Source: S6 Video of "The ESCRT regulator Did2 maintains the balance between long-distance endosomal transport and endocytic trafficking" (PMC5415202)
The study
The authors delete did2, which encodes a regulator of the ESCRT membrane-remodelling machinery, and test how this affects endosomes, their transport along hyphae and trafficking to the vacuole.

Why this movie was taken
It compares an early and a late endosomal marker in the same living hypha. Top row: hypha with the wild-type did2 allele (wt); bottom row: did2Δ hypha. Left: Rab5aC (Rab5a-mCherry, early endosomes); right: Rab7G (Rab7-Gfp, late endosomes and vacuoles). Both channels were recorded simultaneously and are shown in inverted grey, so dark means signal. A region of about 10 µm between nucleus and hyphal tip was bleached with a 405 nm laser to reduce background and make moving signals easier to see; the exact time of bleaching relative to the first frame is not stated. Arrowheads are added by the authors. Exposure 150 ms per frame; printed clock in seconds, 0 to about 21.9 s. Scale bar 10 µm.

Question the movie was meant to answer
In the bleached region, how do Rab5a and Rab7 signals behave, do they occur together, and does this differ between wild-type and did2Δ hyphae?

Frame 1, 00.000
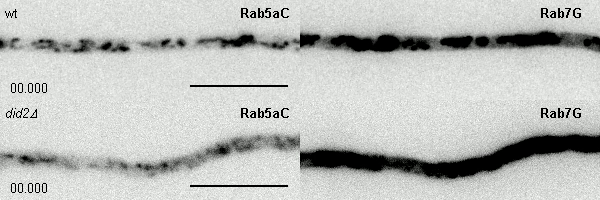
Each hypha carries endocytosed cargo on Rab5a-positive early endosomes, which in *U. maydis* are known to shuttle over long distances along microtubules, driven by kinesin-3 and dynein. As endosomes mature, Rab7 normally replaces Rab5, marking late endosomes and the vacuoles they fuse with. In other fungi, Did2 helps the ATPase Vps4 disassemble ESCRT-III, which sorts membrane cargo into intraluminal vesicles. The experiment asks whether losing Did2 blurs the early-to-late identity switch, so that moving endosomes carry both Rabs.

At this moment the wild-type hypha keeps the two compartments largely distinct in form: Rab5a sits on many small puncta, while Rab7 labels large rounded or elongated bodies, probably vacuoles, separated by paler cytoplasm. In the did2Δ hypha, Rab5a puncta are still present but stand out less from a diffuse background, and Rab7 fills nearly the whole hypha, with one fainter stretch. That could mean more cytosolic Rab7 or many crowded Rab7 membranes, but the saturated display cannot separate these or hide fewer than it shows.

No cleared stretch is evident in either hypha, so this frame probably precedes bleaching. Small Rab7 carriers, if present, would be masked by the strong signal, and motility cannot be judged from one frame.

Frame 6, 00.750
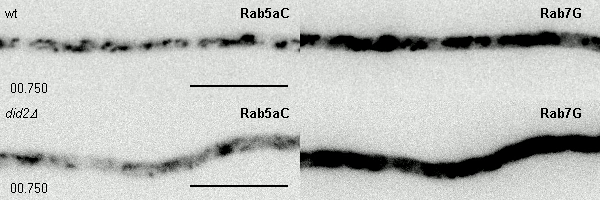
Rab5a-positive endosomes rearrange within 0.75 s in both hyphae, while most Rab7 bodies hold their places, as expected if motors act mainly on the smaller early compartments. In the wild-type hypha, several loose Rab5a puncta near one end of the imaged segment draw together over about a micrometre into a compact cluster, and a small spot separates beside it. That is compatible with motor-driven movement along microtubules, but overlap of endosomes below the resolution limit looks the same as fusion. The large wild-type Rab7 bodies, probably vacuoles, only shift slightly.

In the did2Δ hypha, one faint Rab5a endosome runs about 2 µm away from the bend toward the left flank, at 2.5-3 µm/s, while the Rab5a spot at the rising bend becomes denser. Fast, directed endosome transport therefore still works without Did2. Rab7 remains almost continuous, so neither Rab7 carriers nor their overlap with Rab5a can yet be judged. Neither hypha shows a bleached region.

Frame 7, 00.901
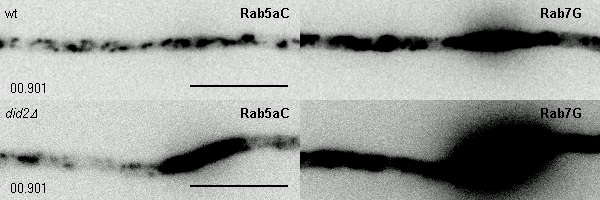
Neither hypha has suddenly gained endosomes. The 405 nm laser is now hitting a stretch of roughly 10 µm in each, so the earlier frames were indeed pre-bleach. Within 0.15 s the Rab7-Gfp signal there flares past the hyphal outline, which no membrane movement could do. The violet light probably excites Gfp, with possible autofluorescence, while also beginning to destroy the fluorophores.

The flare is much stronger in did2Δ at this instant. Its heavier Rab7 signal before the pulse could contribute, but so could a different overlap of pulse and exposure, and a single exposure cannot separate them. The did2Δ Rab5a channel also darkens along the same stretch. Light leaking between channels is a likely cause, so this is not evidence that Rab5a and Rab7 share membranes. Wild-type Rab5a puncta stay recognisable through the pulse, and outside the lit stretch both hyphae keep much of their earlier Rab5a and Rab7 pattern. Carriers later entering the bleached stretch from these unbleached flanks should be the informative ones.

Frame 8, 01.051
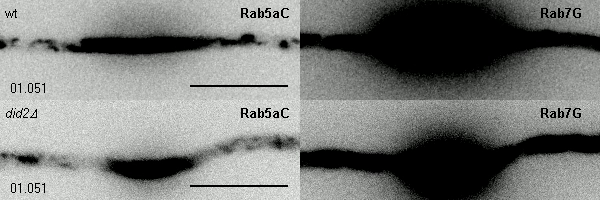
The endosomes themselves are not seen to do anything new in this 0.15 s; both hyphae are still under the 405 nm pulse. The flare has shifted along each hypha by roughly 5 µm, more than ten times faster than the few µm/s typical of kinesin-3 and dynein, so the laser is probably sweeping the region and Rab membranes are not moving in bulk.

In the did2Δ hypha, the Rab5a signal on the rising bend, dense before the pulse, is now pale where the beam has passed. Rab5a-mCherry there is probably already bleached, whereas the unlit flank keeps its signal.

The wild-type flare is now the larger one and also swamps the Rab5a channel, so flare size reports pulse timing within the exposure better than it reports how much Rab7 each hypha holds. Rab5a puncta outside the lit stretch barely move, and co-occurrence with Rab7 remains unreadable.

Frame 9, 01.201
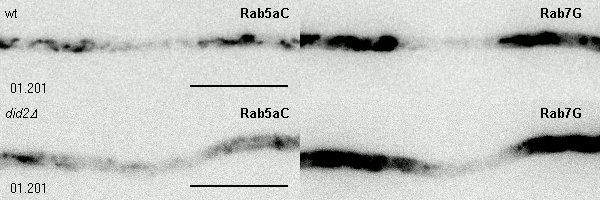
The membranes in the irradiated stretch have probably not moved; they have lost their fluorescent label. The flare has ended in both hyphae, leaving roughly 10 µm nearly without Rab7-Gfp. In wild type this gap ends abruptly at rounded Rab7 bodies, which fits membrane-bound Rab7 on large, slow vacuoles that cannot refill it in 0.15 s.

In did2Δ the Rab7 edge on the left flank fades over a few micrometres. Cytosolic Rab7 diffusing in could produce this, but so could partial bleaching at the beam edge or the fainter stretch seen before the pulse.

Rab5a is weakened but not erased. Faint flecks remain in wild type and a thin diffuse trail in did2Δ, where the rising bend still carries signal, so bleaching there was partial at most. Some dim Rab5a spots may therefore be survivors rather than arrivals. No carrier is yet seen entering, so shared Rab5a and Rab7 remains untested.

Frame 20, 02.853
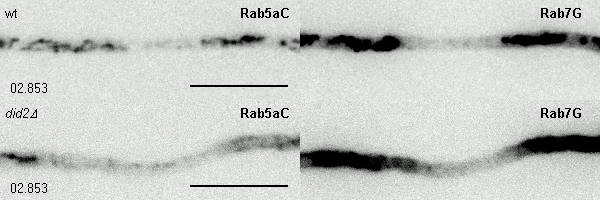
Early endosomes now run into the bleached stretch from the unbleached flanks in both hyphae. In wild type, a compact Rab5a spot leaves the left flank and covers about 3 µm in 1.2 s, near 2.5 µm/s, before pausing just inside the boundary and spreading into an elongated group about 2.5 µm past the edge. That steady speed fits motor transport along microtubules. Rab7 shows no matching spot, only haze, so this early endosome probably carries little or no Rab7. The large Rab7 bodies stay put, ending as abruptly as before.

In did2Δ, a faint Rab5a endosome descends from the rising bend and crosses about 5 µm toward the trough in 1.65 s, close to 3 µm/s. No Rab7 spot accompanies it where the background is clean, so some early endosomes move without detectable Rab7 even without Did2.

Rab7 haze rises smoothly in both hyphae, and more in did2Δ, without resolved carriers. Diffusion of cytosolic Rab7-Gfp fits this form, strengthening the earlier suggestion of a soluble pool, which looks larger without Did2; unresolved small carriers could contribute.

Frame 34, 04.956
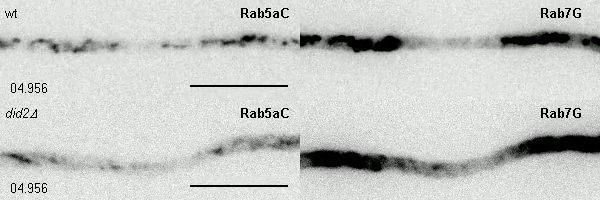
Wild-type early endosomes now cross most of the bleached stretch in single runs. Two Rab5a puncta, about 1.4 µm apart, leave the paused group together and advance some 6 µm in 2.1 s, while another sets out behind them from deeper in the left flank. Speeds of 2.3-2.9 µm/s in one direction fit motor transport along microtubules. Rab7 shows no matching puncta for the leading pair against a clean background, so these carriers probably bear little Rab7.

In did2Δ, a Rab7-positive structure becomes distinct just inside the left-hand margin, shifts about 1.5 µm deeper within roughly 0.75 s, then stalls and thins. A local density moving this way is not simple diffusion, so a discrete Rab7 membrane probably contributes alongside the soluble pool. Faint Rab5a endosomes pass it in the opposite direction, continuing from the bend toward the left flank, so their overlap here is a crossing and not evidence of shared identity. Another Rab5a spot slides down to the foot of the bend, where strong Rab7 at the boundary prevents comparison.

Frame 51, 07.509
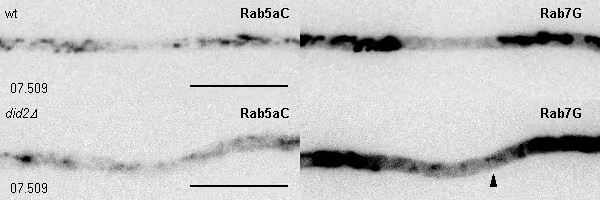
Without Did2, small Rab7-positive carriers now move directionally through the bleached stretch, which moves the explanation beyond a soluble Rab7 pool. One faint carrier separates from the stalled Rab7 structure and advances about 3 µm toward the bend in 2 s, slowing as it goes (authors' grey arrowhead); no Rab5a spot travels with it. A second leaves the strongly labelled right flank and runs the opposite way, about 2.3 µm in 1.05 s (black arrowhead). Roughly 1.5-2.2 µm/s in opposite directions along the same hypha fits kinesin-3 and dynein transport along microtubules, though which motor drives which carrier is unknown because the hyphal tip is not marked.

A Rab5a density that crept down the bend at about 1 µm/s lies ahead of the second carrier, which draws level with it by about 7.4 s. Shared identity is possible but not yet shown by a joint run.

In wild type, a Rab5a endosome runs nearly 6 µm across the bleached stretch at 2.2 µm/s, and another heads back toward the left flank. A very faint Rab7 trace probably accompanies the first until about 6.6 s, then trails it by up to 0.9 µm. It is much weaker than the did2Δ carriers, so wild-type motile endosomes seem to carry little Rab7.

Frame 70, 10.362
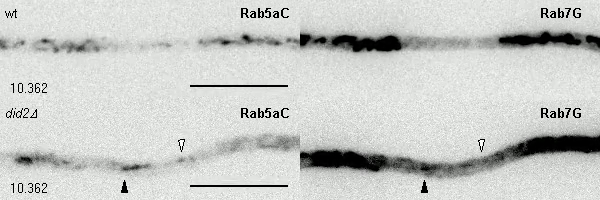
Without Did2, Rab5a and Rab7 now move together through the bleached stretch, the strongest evidence so far for a mixed-identity endosome. The carrier seen leaving the right flank (black arrowhead) runs another 6 µm in 2.85 s, about 2 µm/s without reversing, which fits microtubule motor transport. From the point where it met Rab5a, a dense Rab5a streak 2-3 µm long keeps pace, with the Rab7 spot at its leading end, so more than one endosome may travel in this train. Because both channels are simultaneous, coincidental overlap along this path is unlikely. Gfp leakage is also unlikely, since the intense Rab7 flank leaves Rab5a pale there.

A second Rab5a carrier follows in the same direction (open arrowhead), covering about 6 µm from the right flank at 2.2 µm/s. A fainter Rab7 spot shares its path once it reaches the bleached stretch, so it is probably dual-labelled too.

In wild type, one Rab5a endosome runs nearly 8 µm back toward the left flank at 2.7 µm/s without Rab7 above the haze. Probably, impaired ESCRT-III turnover in did2Δ leaves Rab7 on still-motile Rab5a endosomes, much as late-ESCRT knockdown makes Rab5 and Rab7 co-occur in *C. elegans* [PMC11914609], but the movie cannot show that mechanism.

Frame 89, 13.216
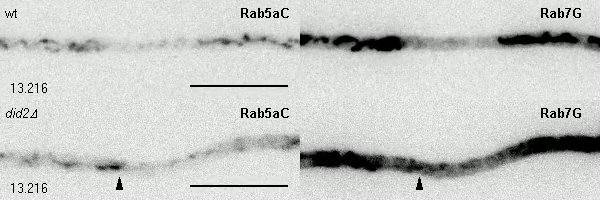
Without Did2, several endosomes now converge in the trough, and the dual-labelled carrier halts among them. It (black arrowhead) advances about 1.3 µm in the first 0.45 s, close to 3 µm/s, and pauses for roughly 1.5 s; its Rab7 spot then drifts back about 1 µm by the end. Meanwhile a Rab5a endosome from the dense left-flank cluster runs about 7 µm at 2.4 µm/s and reaches the bunch just as this drift speeds up. The return could therefore be a switch between dynein and kinesin-3 on one membrane, or overlap with the passing newcomer; the motors are not seen.

The second carrier (open arrowhead) also arrives, about 5 µm in 2.1 s. Rab7 shares its position until about 11.3 s, then lags while Rab5a moves on into the bunch. The two markers may sit on separate membranes that part here, so its mixed identity is less secure than that of the first carrier.

In wild type, Rab5a endosomes keep running through the bleached stretch, mostly toward the right flank at about 2.5 µm/s; one first holds its place for about 2 s. None carries a discrete Rab7 spot, so pausing is normal early-endosome behaviour and does not require Rab7.

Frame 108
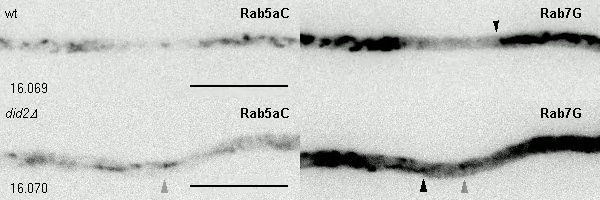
Without Did2, a Rab5a-positive endosome now moves out of the bunch with Rab7 aboard, a second case of mixed identity. From about 14.7 s this carrier (grey arrowhead) advances toward the bend, covering almost 3 µm in 1.35 s. That steady 2 µm/s fits microtubule motors, and a small Rab7 spot keeps pace in the simultaneous channel. Its Rab5a path continues in line with the run that came from the left flank, so it may have passed through the bunch instead of starting there. Another Rab7 spot (black arrowhead) stays behind, almost stationary, with less distinct Rab5a. Overlapping carriers probably separated, although fission is possible, so the earlier pause and turn cannot safely be assigned to one endosome. A dense Rab7 body also pushes about 2 µm out of the left flank, more slowly.

In wild type, a faint Rab7 spot (black arrowhead) travels about 4 µm in 2.5 s, pausing briefly, and reaches the large Rab7 bodies at the boundary. Weak Rab5a accompanies it mainly at first, and fusion is not resolved. Other Rab5a endosomes run the opposite way at nearly 3 µm/s without a clear Rab7 partner. Some wild-type motile endosomes may therefore carry a little Rab7, so Did2 loss probably increases this mixing rather than creating it.

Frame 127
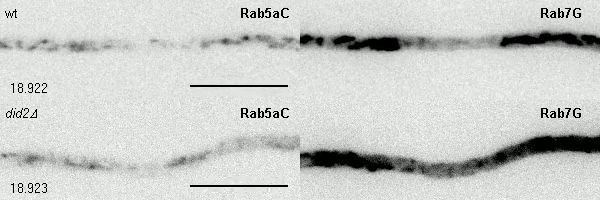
Without Did2, the dual-labelled endosome reaches the foot of the bend and its two markers then part. It (grey arrowhead) advances about 1 µm with compact Rab5a and Rab7 spots together, which strengthens the case for a mixed identity, and both halt for about 0.45 s. From about 17.1 s Rab5a moves on up the bend, some 2 µm in 1.65 s, while the weak Rab7 density mostly stays near the halt until about 18 s. Two adjoining membranes may have separated, or Rab7 may simply be lost in the haze. A second Rab5a endosome follows the same route for about 4 µm at 1.5 µm/s, reaching the former halt late in the interval.

Rab5a from the old bunch returns 2-3 µm toward the left flank, and the Rab7 spot left there (formerly the black arrowhead) drifts back with it, another probable mixed-identity endosome. The trough between is left nearly empty.

In wild type, Rab5a endosomes cross the bleached stretch in both directions at about 2-2.4 µm/s. One pauses for about 0.9 s before others pass its position. A weak Rab7 excess follows one endosome heading toward the left flank, near the detection limit. The faint Rab7 carrier that reached the boundary does not visibly re-emerge; docking, fusion or passage beneath the strong vacuolar signal all remain possible.

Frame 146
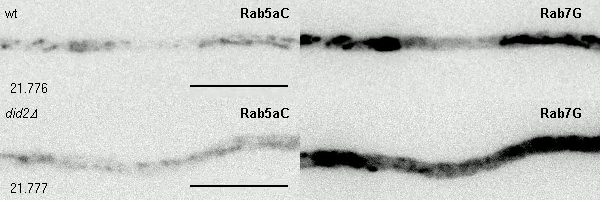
Without Did2, an elongated Rab7-positive carrier draws out from the left flank and travels slowly into the bleached stretch. Its Rab7 signal briefly stretches along one side of the hypha, separates from a stationary body by about 19.8 s, then advances about 2 µm by 21.8 s. Budding or the separation of two overlapping membranes would both fit. At about 1.2 µm/s, well below the earlier runs, motors may be meeting greater drag or opposing each other. One Rab5a spot keeps close to this Rab7 density until about 20.9 s, another probable mixed-identity endosome, then turns back without it.

A second Rab5a endosome starts from the same place but outruns the Rab7 carrier, covering 5 µm at about 2.4 µm/s before stalling near 21 s, where a weak Rab7 spot lies at the same position. Fast and slow carriers can thus leave one site together.

In wild type, Rab5a endosomes still cross the bleached stretch in both directions at 2-3 µm/s, thinning out only toward the end, with Rab7 at most near the detection limit. The Rab5a group lying along a large left-hand Rab7 body condenses briefly near 20.4 s and loosens again, while the body compacts but stays put; fusion is not seen.

Together, these two hyphae suggest that Did2 normally limits Rab7 on motile Rab5a endosomes, although haze and imaging-related fading prevent counting.

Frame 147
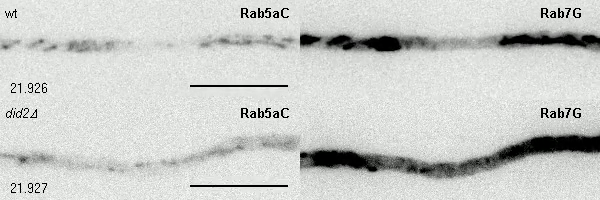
Neither hypha changes its overall organisation in this last 0.15 s, too short for a motor-driven endosome to cover more than about 0.3-0.5 µm. In wild type, the Rab5a endosomes crowded along the large Rab7 body look slightly looser, while that body stays put. This fits early endosomes jostling beside a probable vacuole better than a completed fusion, but one exposure cannot settle it. The bleached stretch still holds no discrete Rab7 carrier.

Without Did2, a weak Rab5a spot in the trough looks a little more compact and shifts by only about 0.2 µm, within the uncertainty for so faint a signal. Rab7 haze prevents a secure match, so this adds no new case of mixed identity. The conclusion therefore still rests on the earlier runs in which Rab5a and Rab7 moved together, with the wild-type hypha offering only a few much fainter counterparts.

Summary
Early endosomes bearing Rab5a are known to move along hyphal microtubules on kinesin-3 and dynein, and normally exchange Rab5 for Rab7 as they mature [PMC4148197]. Before bleaching (0-0.75 s), wild type carried Rab5a puncta and large Rab7 bodies, probably vacuoles; Rab7 nearly filled the did2Δ hypha. The 405 nm pulse (about 0.9-1.05 s) left a Rab7-depleted stretch by 1.2 s, with weak Rab5a remaining. Diffuse Rab7 then rose in both hyphae, more in did2Δ, probably partly by diffusion of soluble Rab7. Rab5a endosomes entered both hyphae from about 1.2 s. In wild type they crossed in both directions throughout, mostly at 2-3 µm/s and with little visible Rab7; one faint Rab7 spot travelled about 4 µm, ending near 16 s. In did2Δ, the first Rab5a endosome to enter also lacked detectable Rab7, but Rab7 carriers ran in both directions from about 5-7.5 s. One kept pace with Rab5a for about 6 µm (7.5-10.4 s), then stalled among others; a dual-labelled carrier moved on at 14.7-16.7 s, after which its two signals parted. A slower Rab7 carrier, at 1.2 µm/s, left the flank at about 19-21.8 s with Rab5a beside it at first.

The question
Partly. In wild type, Rab5a endosomes cross the bleached stretch in both directions while the large Rab7 bodies stay outside. Moving Rab7 is rare and weak: one faint carrier reaching the boundary by 16.069 s, with Rab5a mainly at first, and two traces near the detection limit along Rab5a paths (about 5-8 s and 18-20 s). In did2Δ, Rab5a and Rab7 move together, most clearly at 7.5-10.4 s and 14.7-16.7 s. Simultaneous recording makes chance overlap along these runs unlikely. Overlap is not universal: one Rab7 carrier (5-7 s) had no detectable Rab5a, and some Rab5a carriers no detectable Rab7. This supports more Rab7 on motile early endosomes without Did2. One hypha per genotype, haze, fading and stronger did2Δ Rab7 signal, which may make carriers easier to detect, prevent counting. ESCRT-III is not seen, so the mechanism remains untested here; in *C. elegans*, knocking down late ESCRTs also leaves Rab5 and Rab7 on the same endosomes, as if conversion starts but is not completed [PMC11914609].

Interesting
1. Diffuse Rab7 refills the bleached stretch more strongly in did2Δ, and in both hyphae it keeps rising for well over 10 s, longer than free diffusion alone should need. The soluble pool may be larger, through higher expression or poorer membrane retention, while exchange with membranes or unresolved carriers slows or adds to the refill. Confidence: moderate for the difference, low for the cause. Test: calibrated FRAP, fractionation and Rab7 immunoblots.

2. Dual-labelled endosomes in did2Δ pause, bunch, and sometimes lose one marker's company: Rab5a outruns Rab7 at about 11-12, 17-18 and 20-21 s. Rab5a and Rab7 may sit on joined membranes that separate, or mixed identity may alter motor balance; the authors' S5 Video legend reports weaker shuttling kinesin-3 signal in did2Δ. Many did2Δ runs here are nevertheless as fast as wild type, which also pauses. Confidence: low. Test: track many carriers in both strains, with labelled kinesin-3, dynein and microtubules.

3. A wild-type Rab5a group lies along a large, stationary Rab7 body throughout and condenses briefly near 20.4 s, and the faint Rab7 carrier vanishes at another body. These could be docking or delivery sites, or simply overlap in a narrow hypha. Confidence: low. Test: three-dimensional or super-resolution imaging with a vacuolar dye and a content-mixing assay, with tethering or fusion factors such as HOPS depleted.

